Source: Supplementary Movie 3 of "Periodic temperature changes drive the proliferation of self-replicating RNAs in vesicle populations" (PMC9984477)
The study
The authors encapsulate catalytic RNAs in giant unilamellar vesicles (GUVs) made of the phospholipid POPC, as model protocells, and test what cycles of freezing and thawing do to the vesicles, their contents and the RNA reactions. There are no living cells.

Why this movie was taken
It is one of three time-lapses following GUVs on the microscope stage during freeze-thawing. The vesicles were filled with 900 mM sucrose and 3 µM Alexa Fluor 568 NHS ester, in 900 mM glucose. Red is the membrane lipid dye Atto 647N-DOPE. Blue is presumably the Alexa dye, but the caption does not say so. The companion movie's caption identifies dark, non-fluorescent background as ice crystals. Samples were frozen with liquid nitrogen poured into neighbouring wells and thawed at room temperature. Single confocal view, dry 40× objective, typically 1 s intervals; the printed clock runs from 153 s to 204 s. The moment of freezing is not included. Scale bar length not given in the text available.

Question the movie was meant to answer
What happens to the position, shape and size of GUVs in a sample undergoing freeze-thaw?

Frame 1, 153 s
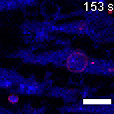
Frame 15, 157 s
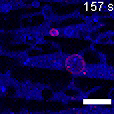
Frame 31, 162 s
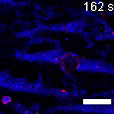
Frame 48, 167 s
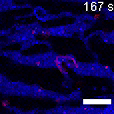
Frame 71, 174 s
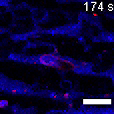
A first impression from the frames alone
Dark domains appear inside the lumen before the vesicle deforms. Frames: dark patches break up the lumen at 160-161 s while the ring is still round. The lumen is almost dark at 162 s with nearly unchanged ring diameter, and dye then reappears in only part of the lumen, away from a dark wedge. Knowledge: ice excludes dye. Inference: ice may have nucleated inside the GUV or entered across its membrane, pushing dye to one side, with that internal ice later acting as the anchor for the rear. Ice inside a still-round vesicle would be a different injury from squeezing by outside crystals. The 161-162 s step also includes a probable depth change, but the patches begin before it.

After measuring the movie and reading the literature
Frozen vesicle turns dark as its membrane thins
One artificial vesicle trapped in ice loses dye from parts of its inside while its outline is still nearly round, and part of its membrane fades in the same frame and is then missing, but the movie cannot show whether ice formed inside, grew in through a gap, or pressed in from outside.

The tests that would decide this finding, z-stacks, separate inner and outer dyes and an ice signal, do not exist in the material. What follows concerns one vesicle in one plane.

Until 159 s (7 of 7 scans) the lumen is evenly dyed inside a complete ring. At 160 s, 17% of core pixels are dark, against at most 5% in 628 fluid patches; at 161 s the excess is within control range. By 162 s the lumen is nearly dark, and 21-35% of it stays dark in the next five scans with little change in fitted radius until 165 s. The 161-162 s step includes a real change of view, but darkness persists when the background again resembles the earlier one. So the observation is partly confirmed: dye loss within a near-round outline is real, while the earliest "domains" are faint speckles, much brighter than ice.

The ring changes too. Lower-right membrane signal is 64-85 in seven of seven scans before 160 s and 9-30 in eight of eight after. A looser measure, letting sector and radius vary, shows only weakening at 160-161 s and a clear gap in six of six scans from 162 s. From 163 s a dark path crosses the gap to outside ice in five of five scans, and later darkness lies mainly on the gap side in six of six.

That favours ice growing in through an opening, about 40%. Important evidence is against it: the first patches are no nearer to the weak sector than elsewhere, and dyed fluid still separates them from outside ice. Ice starting inside (20%) and outside ice indenting a tilted but unbroken bilayer (30%) remain open. The caption calls this phase thawing, although the dark area grows until about 180 s, perhaps through depth changes. Whether internal ice anchors the rear was not tested.

No other movie repeats patches in a round vesicle (0 of 2). Movie 2's vesicle has dark blades within a torn outline.

The paper shows this vesicle's dark-centred horseshoe at 169 s in Supplementary Fig. 17d and explains it as passage through ice channels. Lumen ice is not mentioned in the passages I read. The nearest opened work, PMC5042431, presumes membrane damage behind early darkening of embryos; PMC9603853 treats freezing inside liposomes. What remains new is a single time-lapse coincidence, worth modest interest.

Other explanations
(a) Ice starting inside a sealed vesicle, about 20%. For: onset patches are scattered and not gap-sided, and fluid separates them from outside ice. Against: 0 scans show patches with an unweakened ring; patches never reach ice darkness before 162 s.

(b) Outside ice indenting or covering the vesicle, with bilayer tilted out of plane, about 30%. For: horseshoe shape, a real view change at 28->31, intermediate lumen darkness (which partial-volume mixing would give), and a round dyed vesicle at the end. Against: no red line crosses the wedge mouth in frames 38-48 (9-11 against off-vesicle median 7-8), though an in-plane sheet would be faint.

(c) Noise or focus: for the onset speckles alone about 15%, since frame 28 fails its control; for the whole event about 5%, because darkness persists in frames 45-48.

(d) Lipid debris in the lumen at onset: core red sd rises to 17-21 from 10-13, so it may contribute to the speckle. It does not explain the later wedge.

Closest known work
Nearest opened: PMC5042431. Mouse morulae: 54 of 164 darkened within 1 °C of outside freezing, presumed due to membrane damage before or from external ice. Same: compartment darkening linked to membrane damage. Differs: living embryos, dark flashing, membrane gap not imaged in the passages read.

PMC9603853 (opened): review; bulk and intraliposomal solution freeze at about -20 and -45 °C; mentions ice in the inner compartment and crystals piercing membranes from within or outside. Differs: small liposomes, no single-vesicle movie in passages read.

PMC10687075 (opened): intracellular freezing involves inflow of extracellular ice nuclei; cells.

PMC11252675 (opened): models intracellular ice spread in tissue.

PMC13737446, PMC13639342 (opened for ice passages only): freeze-thaw GUV fusion; no lumen ice found.

PMC9984477 (source): ice ruptures GUVs.

Left as new: only a one-vesicle time-lapse in which lumen darkening coincides with local loss of membrane signal in a near-round GUV.

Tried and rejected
Pure noise rejected for frame 25, not for frame 28. Pure focus rejected for onset and for frames 45-48, accepted as contributing at frame 31. Gap-sided onset: tested and not found. Wedge as dark as bulk ice: my earlier statement, now tested and withdrawn for most of the lumen; it holds along the 70-degree path only. Complete gap at 160 s: withdrawn; weakening then, gap from 162-163 s. Dye leak as rupture clock: unusable, inside and outside near equal. Small lower-left vesicle: brightness follows position and focus, inconclusive. Movie 2: thresholded closed area failed on broken rings; the convex-hull test failed its own control (hull 3502 px against 2894 px for the filled ring at 149, so it includes outside fluid), so those numbers are not used. Movie 1's lumen hole is red-lined, thus not a parallel.

